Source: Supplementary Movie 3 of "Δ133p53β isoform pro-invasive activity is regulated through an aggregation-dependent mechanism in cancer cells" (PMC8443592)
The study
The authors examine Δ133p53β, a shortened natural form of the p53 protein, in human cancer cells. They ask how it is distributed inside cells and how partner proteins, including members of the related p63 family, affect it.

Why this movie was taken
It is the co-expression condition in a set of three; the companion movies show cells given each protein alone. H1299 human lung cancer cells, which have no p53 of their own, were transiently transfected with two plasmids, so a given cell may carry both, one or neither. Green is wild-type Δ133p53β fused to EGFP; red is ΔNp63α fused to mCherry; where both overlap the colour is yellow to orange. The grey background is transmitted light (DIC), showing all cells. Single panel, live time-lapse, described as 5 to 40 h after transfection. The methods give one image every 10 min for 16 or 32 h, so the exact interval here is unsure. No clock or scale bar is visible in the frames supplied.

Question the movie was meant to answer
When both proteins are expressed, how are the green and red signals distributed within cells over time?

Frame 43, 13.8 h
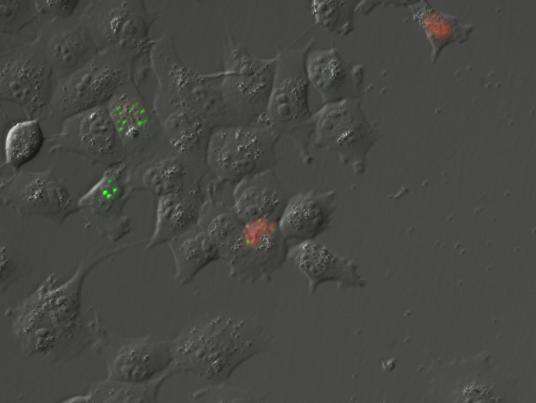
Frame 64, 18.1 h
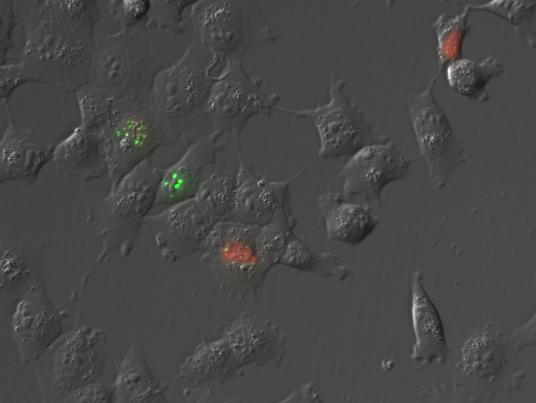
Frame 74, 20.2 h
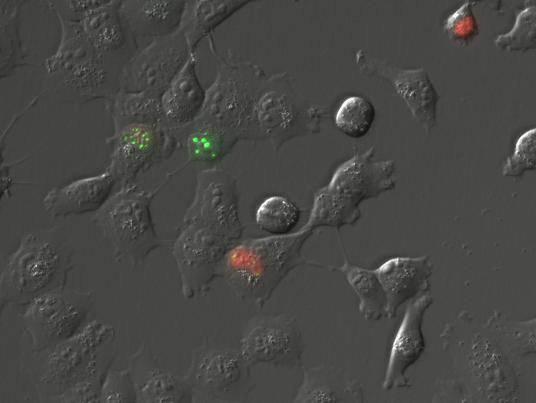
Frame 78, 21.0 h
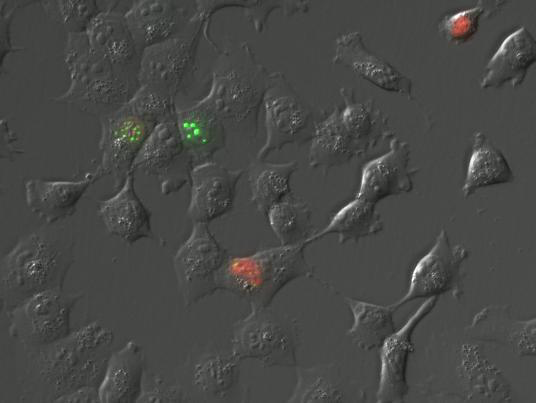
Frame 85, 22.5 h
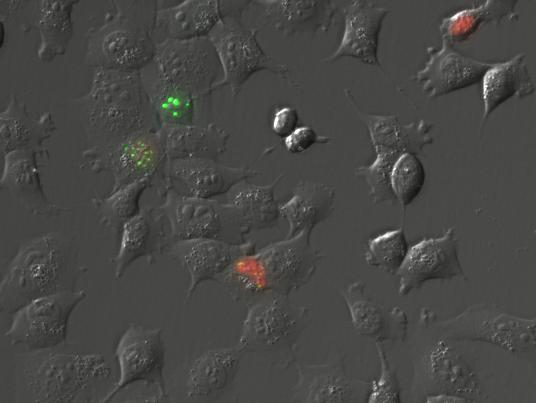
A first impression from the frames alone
A dozen or more small bodies coexist for about 20 h without coarsening when ΔNp63α is present. The many-foci cell keeps separate, similar-sized spots with no clear merging, while the cell without detectable ΔNp63α has about half a dozen large, growing, touching bodies. Liquid droplets would normally coarsen or fuse over such times. ΔNp63α could cap body growth, the bodies could be solid or chromatin-anchored, or the lower Δ133p53β supply could explain it all. Co-expression may thus change the size distribution of bodies rather than abolish them.

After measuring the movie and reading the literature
Many small protein clumps persist beside p63
In one lung cancer cell carrying a second protein, ΔNp63α, about 13 small clumps of a shortened p53 persist without falling in number for about 21 hours, but clump number does not fall in the one comparison cell without it either, so the lack of merging cannot be credited to ΔNp63α.

The tests that would decide the cause were not possible: many cells matched for total Δ133p53β, titrated ΔNp63α, and FRAP on individual bodies in a co-expressing cell. What follows rests on one cell per class.

The observation holds. In the many-foci, ΔNp63α-positive cell the count stays at 12-14 from frame 33 to the end, slope 0.2 per 100 frames with a 95% range of -1.6 to 1.9. The same detector recovered synthetic counts of 13, 11, 9, 7 and 5 correctly, so a fall from 13 to 9 would have been seen. No clear fusion was seen by eye. Individual bodies could be matched over about 8 frames, not over 24. A second co-expressing cell looks different, with one dominant body and a few small ones, and could not be counted: the pattern is 1 of 2.

The contrast with the green-only cell is weaker than first read. Its count does not fall either, in any of five detectors. Its bodies enlarge while green rises 4.6-fold, against 1.4-fold in the many-foci cell, and touching bodies form a crescent still elongated about 40 frames later, unlike a relaxing liquid. In Movie 1, without ΔNp63α, a large body sits beside small ones for many hours. Persistence without coarsening is therefore not specific to ΔNp63α, and is expected from the paper's description of solid-like aggregates.

One difference remains: at equal total green, 12.6 spots against 7.0, largest regions 47 against 150 pixels. It shrinks to 8.1 against 5.0 or 5.1 against 4.1 with other detectors, the strictest of which also undercount known bodies. Supply does not readily explain this excess; cell-to-cell variation could. Red appears with the foci from about frame 15, so an early ΔNp63α effect is not excluded, but its later five-fold rise leaves the count unchanged.

The paper reports reduced aggregation, and absence of aggregates in fixed co-expressing cells. This movie qualifies that for one cell. The nearest paper, eLife 2025, attributes Δ133p53β-ΔNp63α binding to co-aggregation.

I judge early-set, solid-like aggregates most likely (0.55) and ΔNp63α control of number unlikely but open (0.12).

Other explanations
(1) Supply explains body SIZE: 0.6, overlaps the main reading. For: green rises x1.4 in A, x4.6 in B. Against it as cause of NUMBER: at matched green A has more spots in most settings.
(2) Cell-to-cell variation in nucleation explains the number difference: 0.55. One cell per class; cell C has red but not many equal bodies. A faint left-edge cell shows 5-7 small foci with red near zero, but B has 4-6 at similar green, so it is weak evidence.
(3) ΔNp63α raises number or caps growth: 0.12. For: A>B at matched green; weak red in A from about frame 15, with the foci. Against: cell C; a five-fold later red rise leaves A's count flat; spots in redder regions are only transiently weaker (16 v 22-24 at frames 91-135).
(4) Chromatin anchoring of liquid bodies: 0.2. Short-lag pattern persistence fits anchoring or solidity equally; no chromatin marker.
(5) DIC granules or compression create the foci: under 0.05 for existence; larger for exact counts.

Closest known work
NEAREST: PMC12422735 (opened, passages; eLife 2025). Same protein pair: Δ133p53β is soluble at low expression in H1299, and its co-IP with ΔNp63α is reduced by p63 V603D, read as co-aggregation. Differs: biochemical, no live body counts in the passages read.
PMC8443592 (opened): same movie, solid-like aggregates reduced by ΔNp63α; no counts found.
PMC8316449 (opened, passages): simulated surfactant clients give many size-conserved droplets.
PMC8613291 (opened, passages): simulated chromatin retards nucleolar coalescence.
PMC12254321 (opened, passages): slow, chromatin-dependent coarsening of engineered condensates over minutes.
PMC13643503 (abstract only): transcriptional condensates resist coarsening.
LEFT AS NEW: a stable count of about 13 bodies over about 21 h in one live ΔNp63α-positive cell.

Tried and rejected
Colour-difference planes for counting: blocky. First false-positive estimate returned no windows, redone in a check. Foci-before-red ordering: rejected, both appear from about frame 15. Left-edge cell as p63-negative many-foci control: too dim, no more spots than B at similar green. 'B coarsens, A does not': B's count does not fall in five detectors. Cell C: spots swamped by red, not countable. Strict detectors as a test of A v B: they undercount 13 synthetic bodies. Following every body for 20 h: pattern match near null at 24 frames.

